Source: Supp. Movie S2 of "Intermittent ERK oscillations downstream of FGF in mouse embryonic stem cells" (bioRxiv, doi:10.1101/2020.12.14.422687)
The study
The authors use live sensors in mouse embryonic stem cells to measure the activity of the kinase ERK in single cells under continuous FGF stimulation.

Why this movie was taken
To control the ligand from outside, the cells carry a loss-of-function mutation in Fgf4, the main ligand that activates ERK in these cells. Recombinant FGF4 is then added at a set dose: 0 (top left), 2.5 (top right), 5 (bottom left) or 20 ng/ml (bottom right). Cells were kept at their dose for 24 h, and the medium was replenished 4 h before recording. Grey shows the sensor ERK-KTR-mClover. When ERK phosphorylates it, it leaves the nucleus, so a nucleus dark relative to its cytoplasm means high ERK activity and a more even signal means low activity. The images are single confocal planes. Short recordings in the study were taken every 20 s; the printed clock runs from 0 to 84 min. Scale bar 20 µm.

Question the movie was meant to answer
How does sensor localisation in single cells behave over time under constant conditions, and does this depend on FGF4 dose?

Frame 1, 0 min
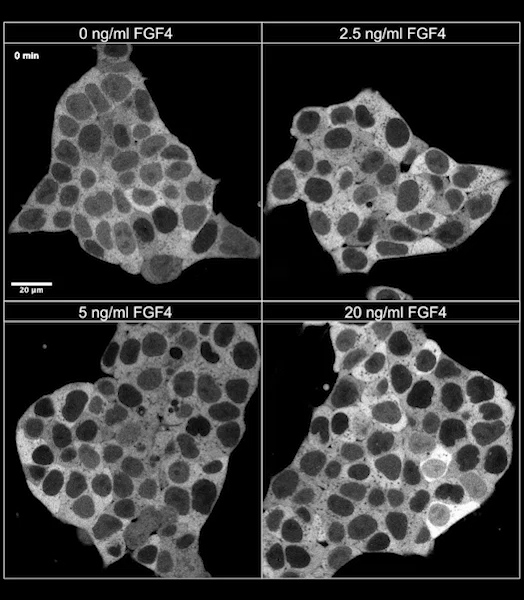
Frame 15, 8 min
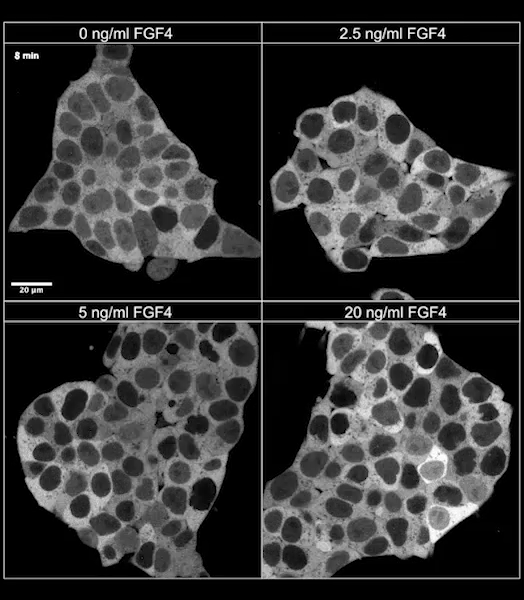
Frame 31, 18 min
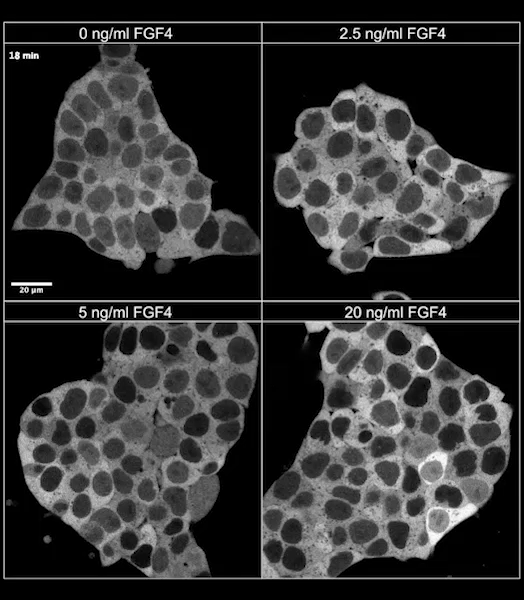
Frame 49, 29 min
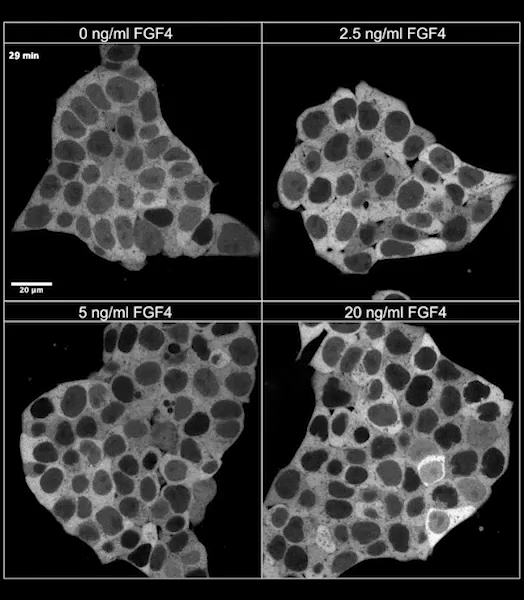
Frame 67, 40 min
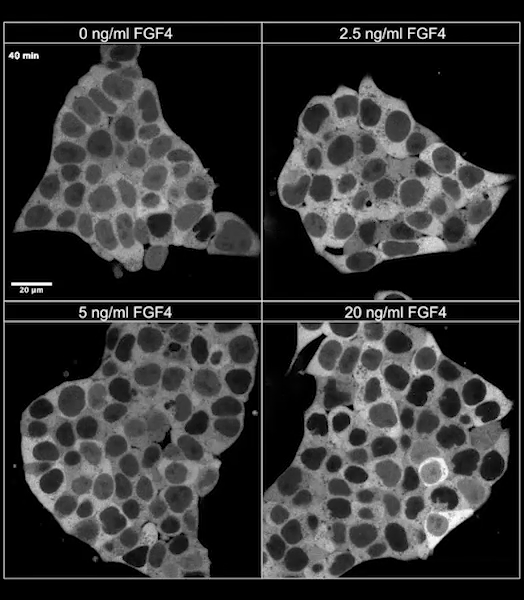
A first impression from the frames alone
ERK pulses of similar length at every FGF4 dose; dose changes how many cells pulse and how many stay active. Seen: nuclei empty and refill within minutes under constant ligand. Earlier counts gave 1 of 36 pulsing cells without FGF4, 16 of 30 at 2.5, 48 of 58 at 5 and 41 of 57 at 20 ng/ml. Half-height duration was about 4 min at each non-zero dose, and persistently depleted nuclei were commonest at 20 ng/ml. Inference: each cell acts as an excitable or oscillatory unit whose pulse shape is set by fast feedback (ERK onto RAF/MEK, or phosphatases). Ligand would set the chance of firing, and the highest dose would push some cells into sustained activity. The fraction of pulsing cells may peak at an intermediate dose, but there is only one field per dose.

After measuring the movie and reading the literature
FGF4 mainly changes how many cells pulse ERK
In this one movie, stem cells kept at 2.5, 5 or 20 ng/ml of the signal FGF4 fire bursts of the enzyme ERK that last about four minutes at half height at each dose, and almost none fire without it; the source paper already reports this from more cells.

Three tests the claim needs cannot be run on these files: replicate fields per dose, a phospho-dead sensor, and feedback mutants. So the mechanism is untested, and all counts below describe one colony per dose.

Nuclei darken and refill over minutes under constant FGF4, and this is real. I tracked 36, 32, 54 and 54 nuclei at 0, 2.5, 5 and 20 ng/ml. In the panel without FGF4 the whole field dims three times, cytoplasm as well as nuclei, and this alone makes 12 of 36 cells seem to pulse. Corrected, pulsing cells number 3/36, 24/32, 52/54 and 45/54. The rise from 0 to 2.5 to 5 ng/ml is firm; 20 ng/ml is no higher than 5.

Pulse width at half height is 4.2, 3.7 and 3.7 min. The detector reads inserted pulses of 2-11 min in order, so it does not force this. But equality is not proved: 2.5 ng/ml may be up to 0.9 min longer, some log-scale tests reach significance, and at 5 ng/ml darker nuclei pulse slightly faster. Pulse height also differs between doses, being largest at 5 ng/ml, whereas the paper finds no difference in its larger set. In movie S1, 24 of 27 cells pulse in serum with a 3.6 min width, against 1-4 of 17 with MEK inhibitor.

Two parts are weak. First, "how many stay active". Dark nuclei are commonest at 20 ng/ml (36/54), but only 3 of those 36 show no pulse on a linear scale and none on a log scale; 11 or 5 show at most one. Two dark, linearly silent nuclei occur without FGF4, and the published paper warns that chronic FGF4 loss shifts this sensor independently of phospho-ERK. In favour of higher activity, phospho-ERK does rise with dose in the authors' blots and staining. Second, the peak at 5 ng/ml holds on a linear scale (p=0.03) but not on a log scale (p=0.17-0.53).

The main finding is the source paper's own conclusion, plotted in Fig. 3. Its 6 min durations run trough to trough, which fits about 4 min at half height. Its published version is the nearest paper I opened. A later study in mouse stem cells found that a Raf inhibitor widens the pulses, which makes RAF control plausible and proves nothing about this movie.

What is left is a caution: remove field-wide dips before setting thresholds from unstimulated cells, and do not read a dark nucleus as sustained ERK activity without calibration.

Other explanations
1. Brightness or focus changes mimic pulses. True for 9 of the 12 apparent 0 ng/ml pulsing cells; rejected for the stimulated panels, where zero-lag correlation is about 0. About 3%.
2. The width is set by the filter or by sensor transport. Filter excluded. Transport: the authors' FRET and KTR traces correlate at about 0.8 in 10 cells with zero lag in the example shown, which argues against it. About 7%.
3. Some cells at 20 ng/ml are locked in sustained ERK activity. About 20%. Only 3/36 (linear) or 0/36 (log) dark nuclei have no pulse; with at most one, 11/36 or 5/36. Two dark, linearly silent nuclei occur with no FGF4. The published paper reports a pERK-independent sensor shift after chronic FGF4 loss. For the rival: population pERK rises with dose up to 20 ng/ml by blot and staining.
4. The pulsing fraction truly peaks at 5 ng/ml. About 15%. Linear p=0.03, log p=0.17-0.53; the paper's pulsing-time data plateau. Neither scale is neutral.

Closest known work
PMC8918804 (opened in part): published version of the source; same result, plus pulse trains, EpiSCs and the warning on sensor C/N. Nothing in the main finding is new beyond it; what is left is the field-dip caution and the count that most dark nuclei at 20 ng/ml still ripple.
PMC10257726 (opened in part): mouse ESCs with a FRET sensor, ~10 min pulses, active and inactive cells; a Raf inhibitor widens pulses to 18-20 min. No FGF4 titration in mutant cells.
PMC5206726 (opened in part): EGF model with constant amplitude but dose-dependent duration and frequency, period 1 h or longer.
Not opened, ids seen in the reference list of a check: PMC4151532 (Albeck 2013, frequency-modulated EGF pulses) and PMC2824493 (Shankaran 2009, ERK oscillations).

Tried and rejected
Cell-to-cell coordination: near and far pairs both near zero after the common signal is removed. Filter floor: rejected by injection. Pixel noise: rejected at 2.5-20 ng/ml by split-nucleus correlation of 0.86-0.94. Mitotic entry as the source: trimming 1, 6, 3 and 2 mitosis-like tracks removes only 0, 2, 0 and 1 pulsing cells. Uncorrected nuclear intensity: rejected. Peak at 5 ng/ml: not robust to scale. MEK-inhibitor control is weak: 17 faint nuclei; the one large event near 33 min matches no obvious nuclear emptying by eye and may be a tracking error, which I did not prove.

